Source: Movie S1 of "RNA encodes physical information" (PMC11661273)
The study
The authors use a computer algorithm to redesign the CLN3 cyclin mRNA of the filamentous, multinucleate fungus Ashbya gossypii with synonymous mutations only, so that the encoded protein is unchanged but the mRNA is predicted to sample a narrower (L designs) or wider (H designs) range of folded structures. CLN3 mRNA forms condensates with the RNA-binding protein Whi3. They compare the designs in vitro and in living cells.

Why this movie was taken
It is one of four time-lapses of living strains (L1, L2, H1, H2). Here several hyphae carry the L1 design, integrated at the endogenous locus as the only copy of CLN3. The single grey channel is Whi3-tdTomato (561 nm excitation); brighter means more Whi3. Black, excluded circular regions inside hyphae are nuclei, according to the caption. One panel; one frame every 10 s for about 10 min (printed clock 00:00 to 09:50). Scale bar 20 µm.

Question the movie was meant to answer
How is Whi3 distributed in living hyphae of the L1 strain, and how do its assemblies look and behave over time?

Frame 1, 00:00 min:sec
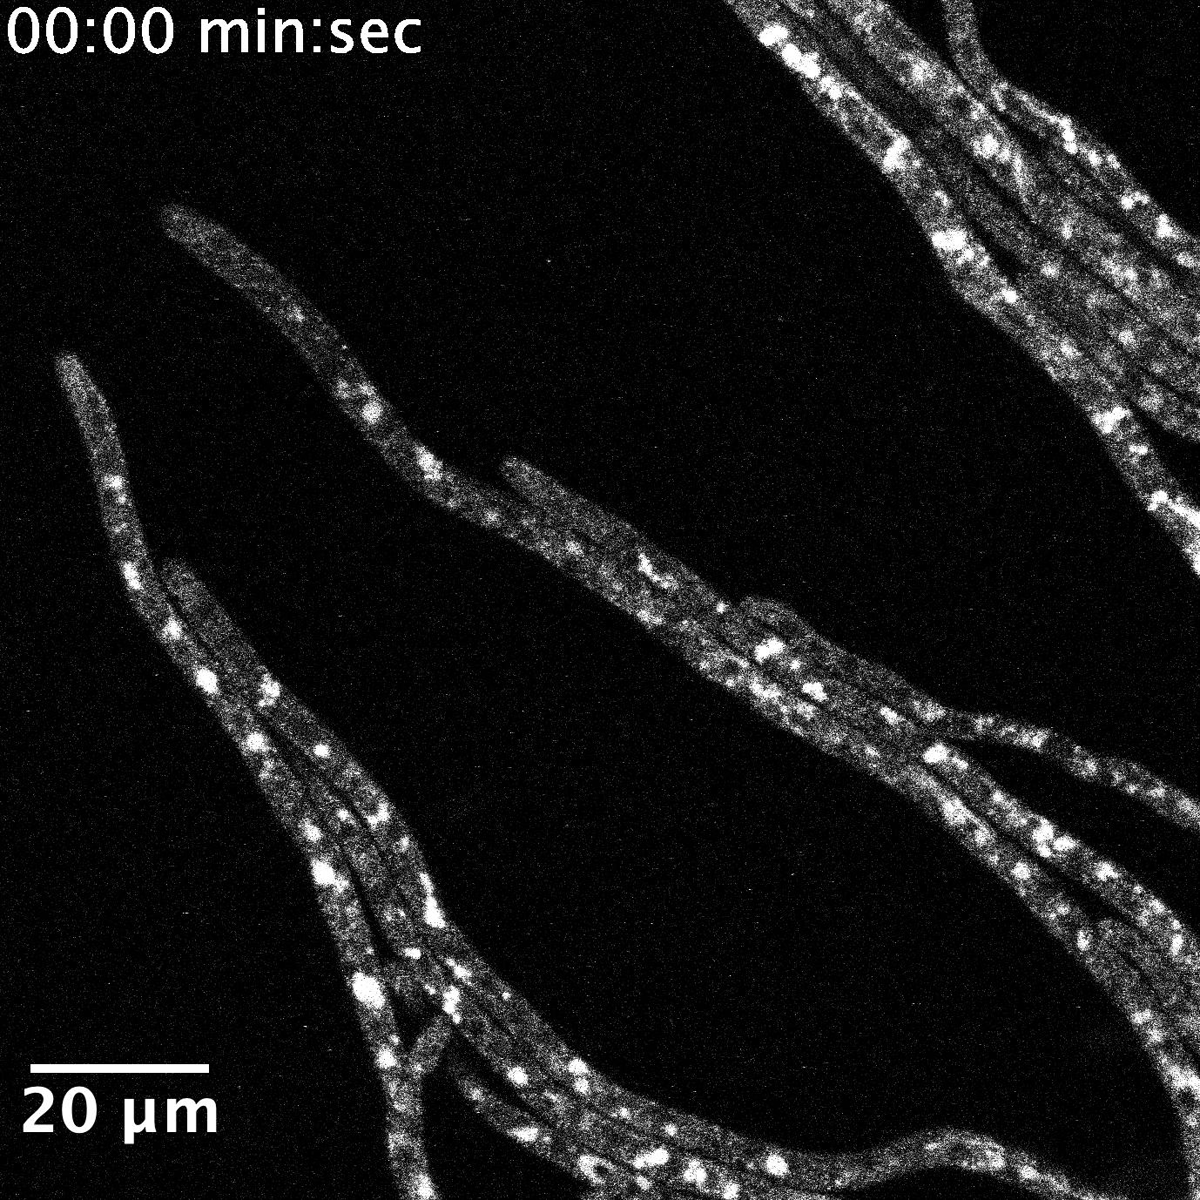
The hyphae of *Ashbya* are long tubes of continuous cytoplasm shared by many nuclei, which from other work are known to divide out of step with their neighbours. Whi3, an RNA-binding protein with a polyglutamine-rich stretch, helps make this possible: it condenses with CLN3 cyclin mRNA near nuclei, probably keeping cyclin production local, and with other transcripts such as BNI1 at sites of polarized growth. Here every CLN3 transcript carries the L1 sequence, which encodes the same protein but is predicted to sample fewer folds. The experiment asks how that RNA change alters Whi3 assemblies in the cell.

At the start, Whi3 is already split between a dilute cytoplasmic pool and many assemblies, from barely resolved puncta to bodies 2–3 µm across. Many of the larger ones are lobed, elongated or clustered, suggesting touching bodies that have not rounded up, though a single frame cannot separate slow fusion from crowding or wrapping around nuclei. A few curve around darker, probably nuclear, spaces. Older hyphal segments are rich in assemblies, whereas the last 15 µm or so behind the leading tips holds mostly diffuse Whi3. CLN3 itself is unlabelled, so which assemblies contain it is unknown.

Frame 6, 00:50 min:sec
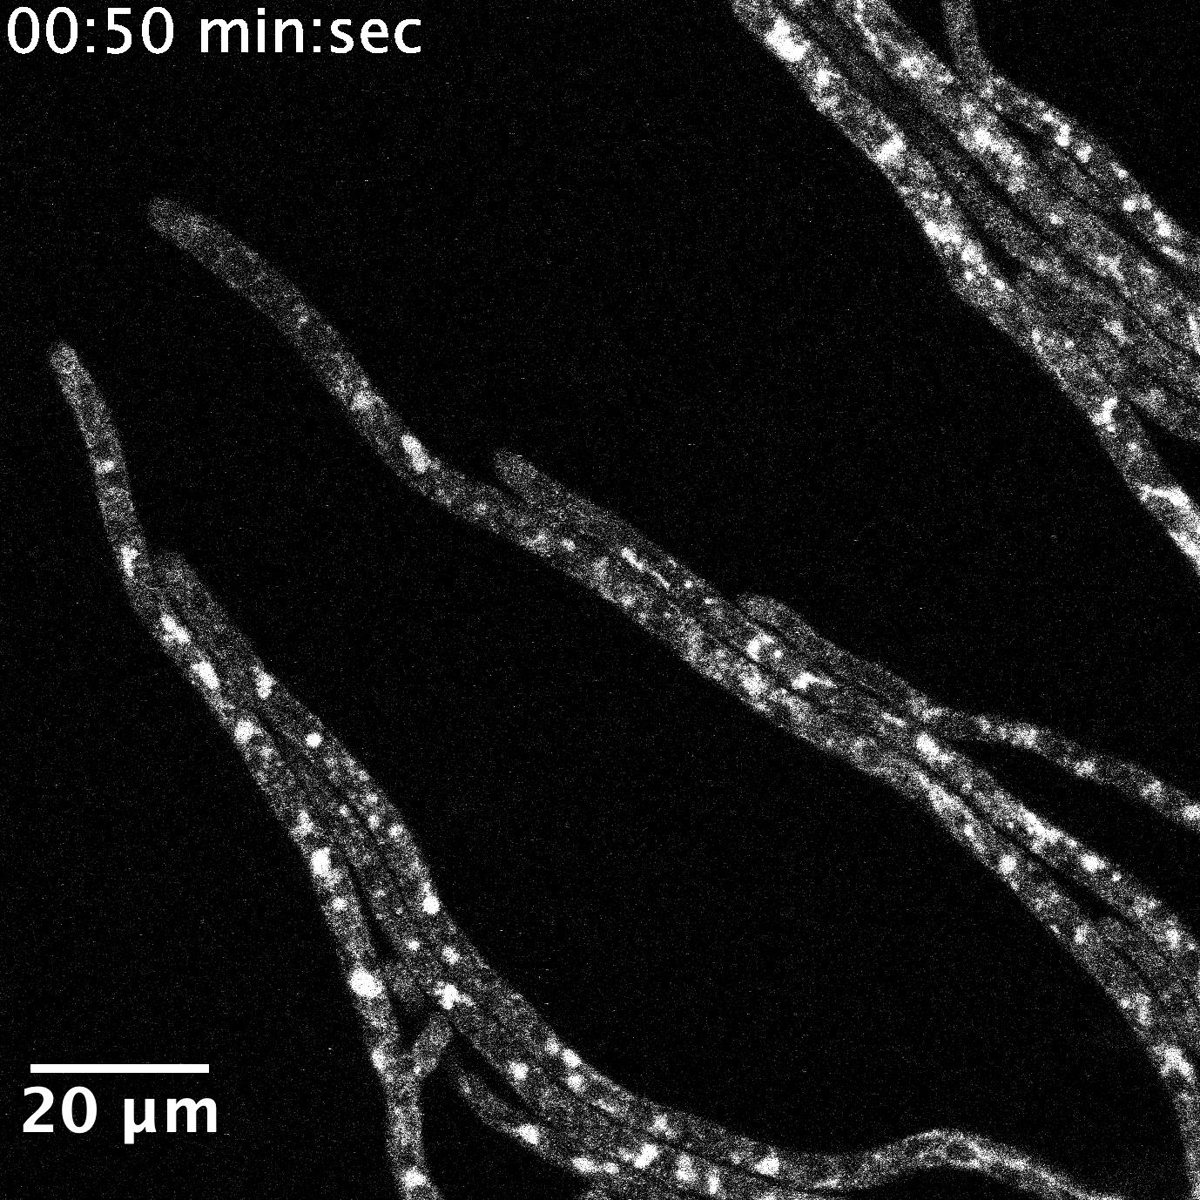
The hyphae are growing, and their Whi3 assemblies are travelling forward with the cytoplasm. The two longest tips advance about 1–1.5 µm in 50 s, while many assemblies well behind them shift tipward by a similar distance, most clearly the bright body behind the central tip. Neighbours mostly keep their order, which fits bulk flow feeding the expanding tip; random diffusion would not give this shared direction. Fungal nuclei are also known to be moved by cytoplasmic flow and motors, so some assemblies may be riding beside nuclei. The tip cytoplasm stays mostly diffuse.

Some assemblies also change shape. In the central bundle, a kinked body becomes a thin, beaded strand, and a compact one draws out sideways. A tight cluster nearby becomes fainter and looser. Such bodies are probably deformable and squeezed by flow, nuclei or other organelles, but rotation or leaving the focal plane could look the same. Many others persist, and no clear fusion followed by rounding is visible.

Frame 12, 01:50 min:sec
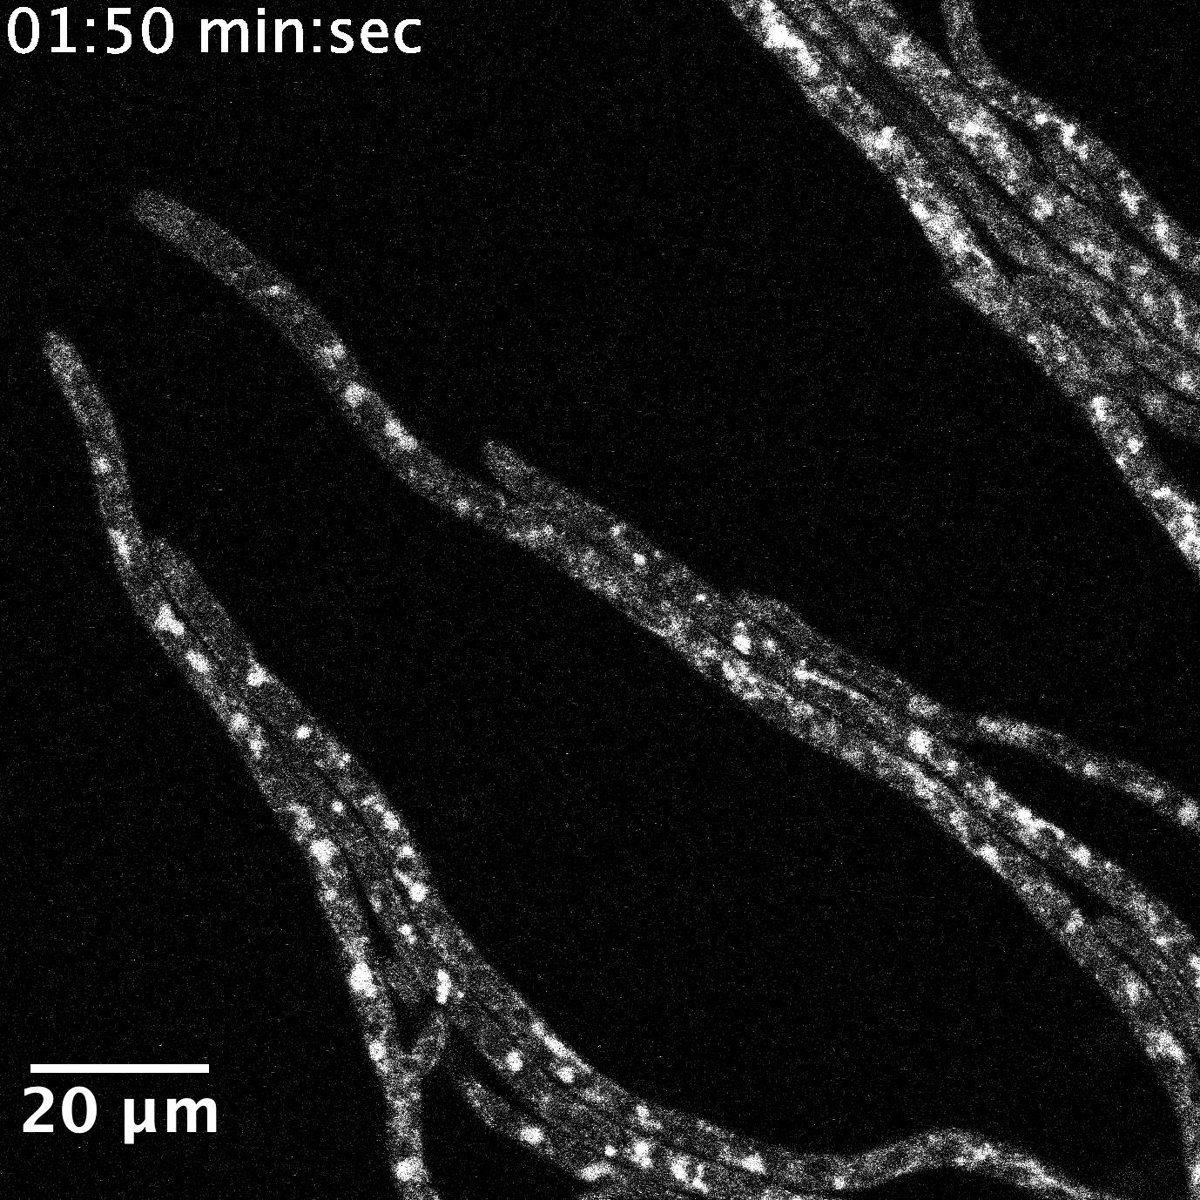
Whi3 assemblies keep their material while changing shape, and these changes go both ways. In the central bundle, the body that was drawing out sideways is now a continuous thread about 7 µm long, while the beaded strand ahead of it has given way to separate puncta. In the neighbouring bundle, small puncta line up into a curved strand, then return to beads within about 30 s. Flow or passing nuclei may stretch them; Whi3 is also known to associate with ER in *Ashbya*, so a membrane could guide the threads. Motion through the focal plane remains an alternative.

A lobed cluster near a branch point becomes narrower yet stays lobed, so its parts probably adhere without coalescing quickly. Large bodies nearby persist and shift only about 1 µm.

Growth continues, with the central tip advancing about 2 µm. Some Whi3 assemblies behind it move farther, gaining on the tip, so transport there is probably more than passive filling of new tip volume.

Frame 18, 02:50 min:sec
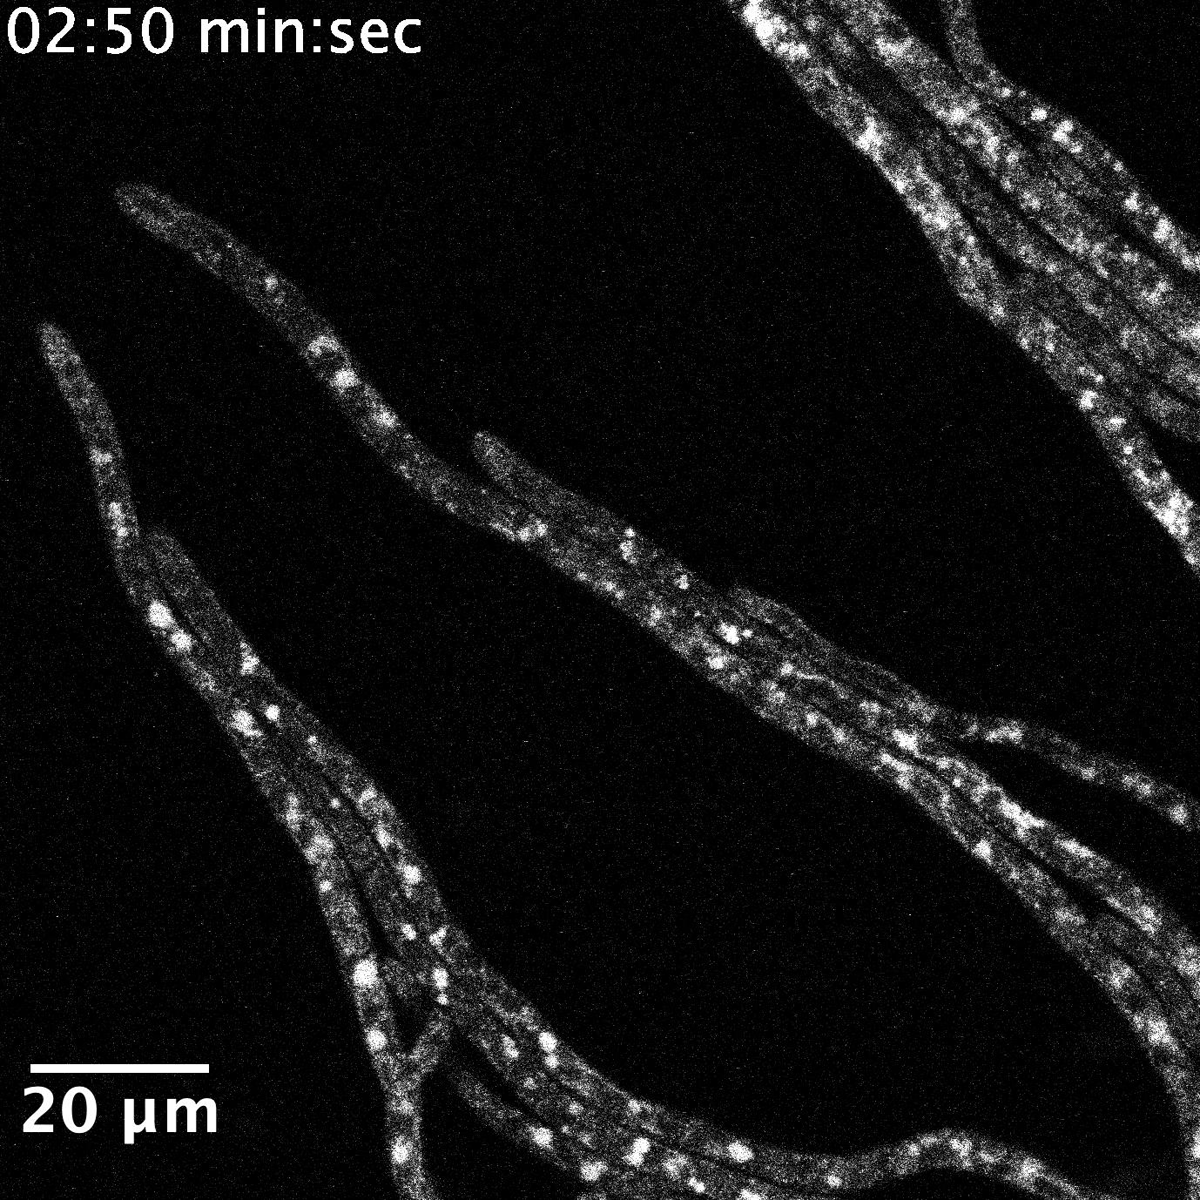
Whi3 threads in this strain are transient. The thread in the central bundle persists for about 20 s, then shortens and dims, leaving a compact head with a short, faint tail beside separate puncta. Relaxation or breakup once the stretching force or membrane support is lost could explain this, as could part of it tilting out of focus.

Near the front of the left-hand bundle, a three-cornered Whi3 body becomes more rounded, while the body behind it moves farther forward and narrows the gap from about 6 to 3.7 µm. They stay separate, so contact and fusion remain untested. The outline change hints at slow relaxation, though rotation could mimic it. A large body near the branch point barely moves, so transport is uneven and some assemblies are probably anchored or held back by neighbours.

Behind the central tip, which advances about 2 µm, Whi3 now borders a small dark space, probably a nucleus. The two bodies following it move forward about 2 µm or a little more, as expected if the cytoplasm carries them with growth.

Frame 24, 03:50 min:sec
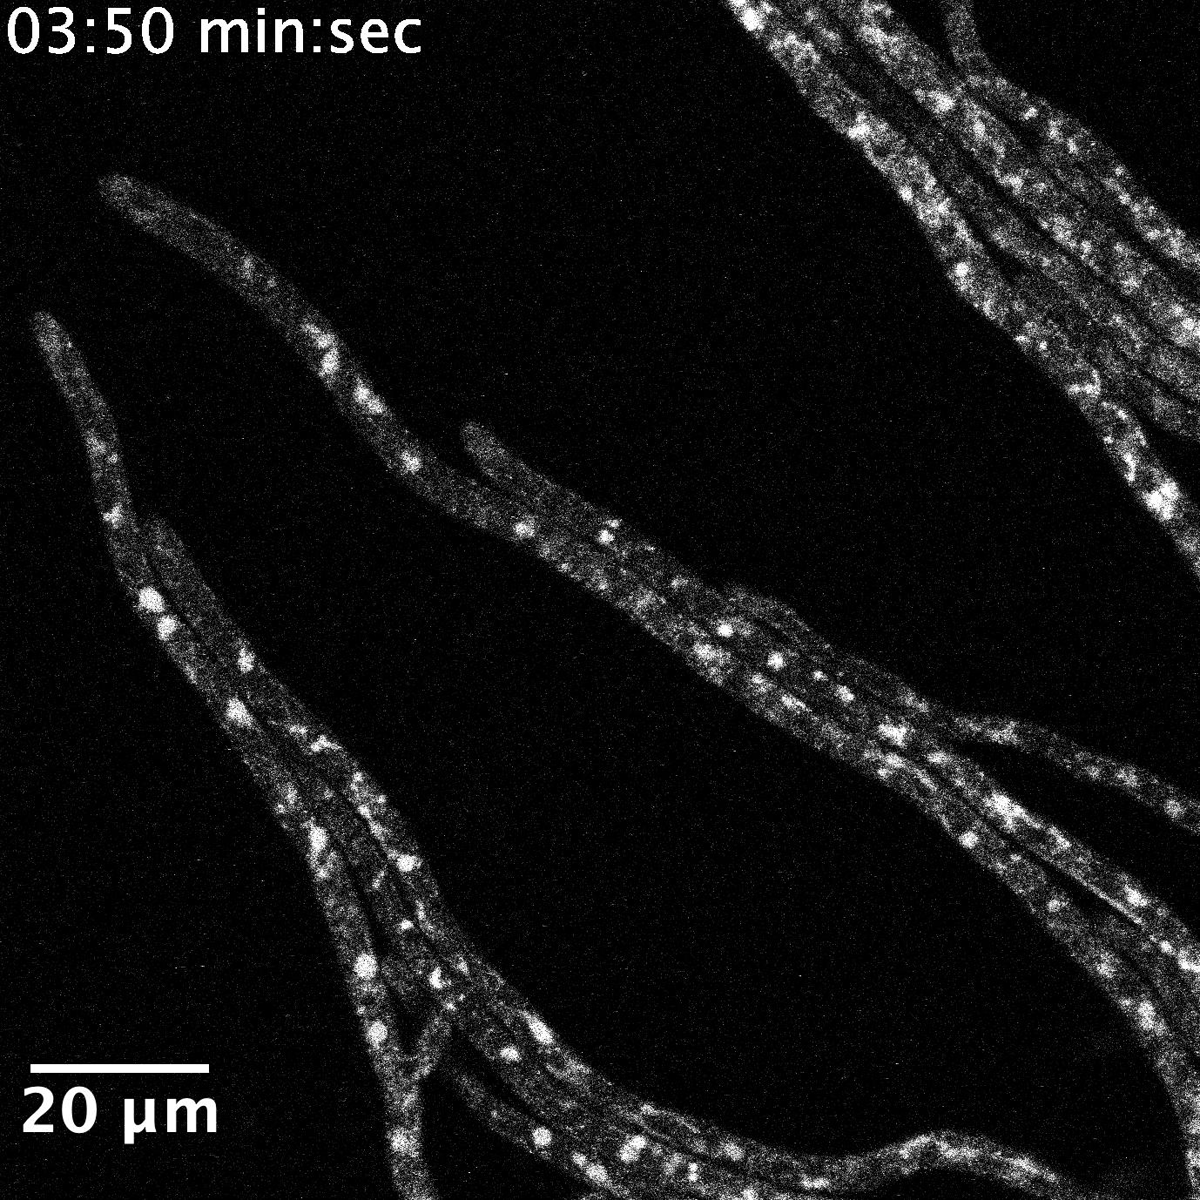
A Whi3 thread in the central bundle comes apart into puncta. The head and faint tail that seemed to end it at 02:50 had not finished: the tail bends and brightens, straightens by 03:30 into a strand about 6 µm long attached to the head, lies separate from it by 03:40, and is replaced 10 s later by two puncta about 3.5 µm apart. A deformable strand that beads once stretching or membrane support is lost would fit. Retraction or tilting out of focus could look similar, so this alone does not show the assemblies are liquid.

Threading is neither peculiar to one site nor always so brief. In the left-hand bundle a strand forms by 03:10 and is still present, more beaded, at 03:50; another, thin, straight and about 10 µm long, now runs along the hypha farther back in the central bundle. That alignment suggests flow or a long track such as ER or microtubules.

The two large bodies near the left-hand front travel forward about 2.5 µm together, still under 4 µm apart and unfused, as the tips keep growing.

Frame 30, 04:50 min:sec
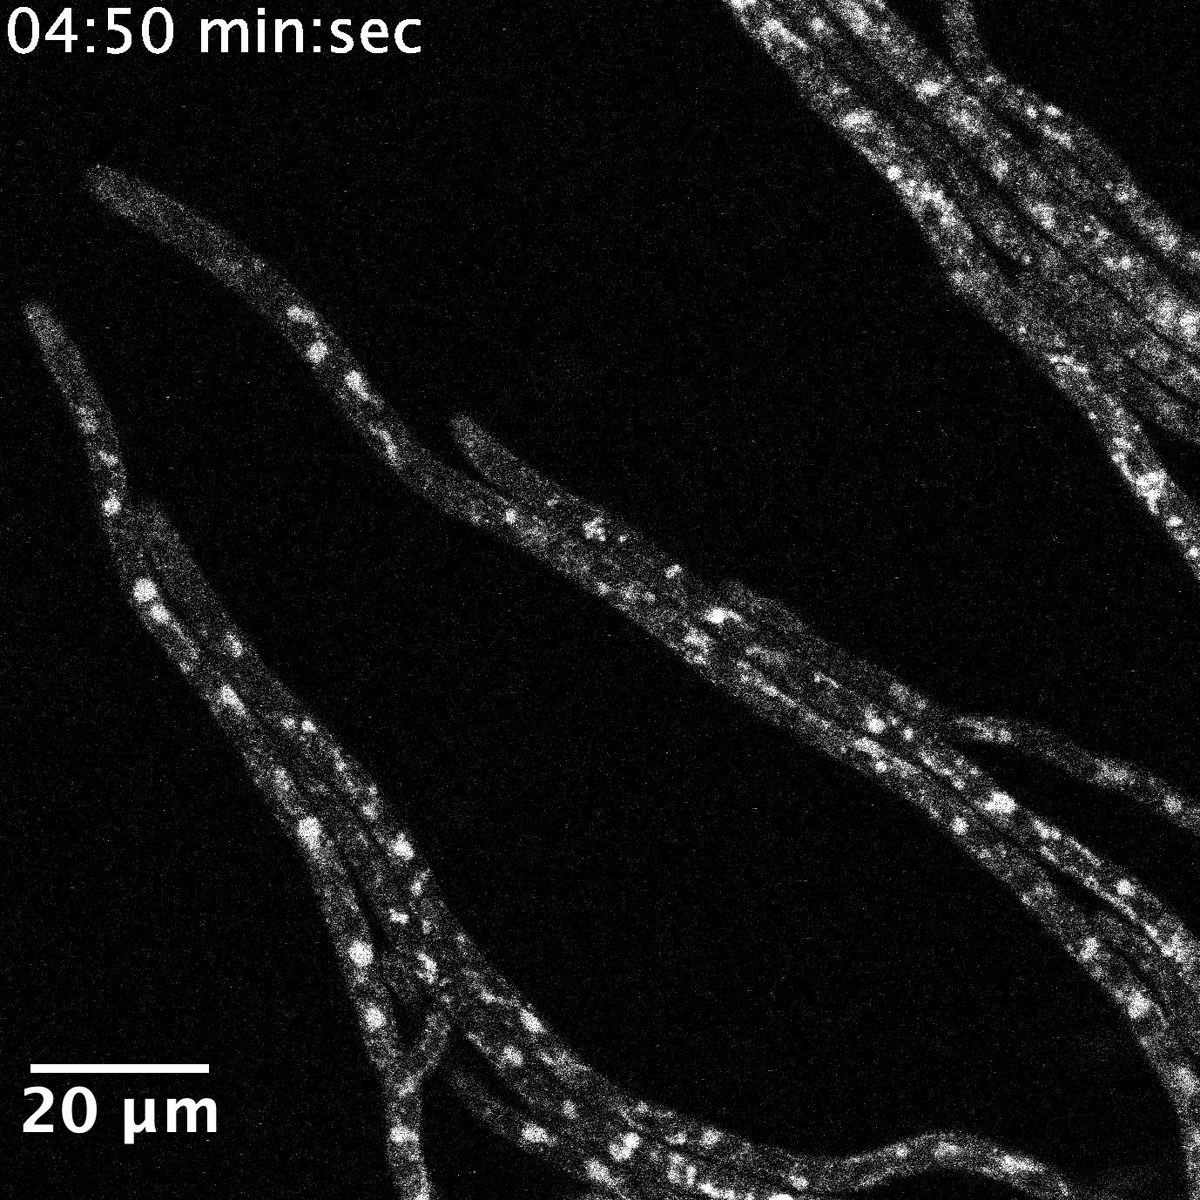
Whi3 puncta and threads in this strain interconvert, so beading is not an endpoint. In the central bundle, roughly where a thread gave way to two puncta by 03:50, the puncta first dim and shift, then a short curved strand appears by 04:40 and persists, straighter, at 04:50. The rounded body ahead of them also becomes lopsided and gains a side arm, while the one between fades into a diffuse patch. Repeated pulling by flow, or Whi3 binding a moving ER membrane, would explain this better than surface tension alone, which should only round bodies up. Different material entering the focal plane remains possible.

Behind the central tip, which advances about 2 µm, the elongated, lobed Whi3 body resolves into two bodies about 4.5 µm apart. Its parts were therefore probably neighbours or weakly adherent, not merging. The left-hand pair is still separate, just under 3 µm apart, after travelling about another micrometre, and its rear member is now dimmer and drawn out. Proximity alone has not produced fusion here.

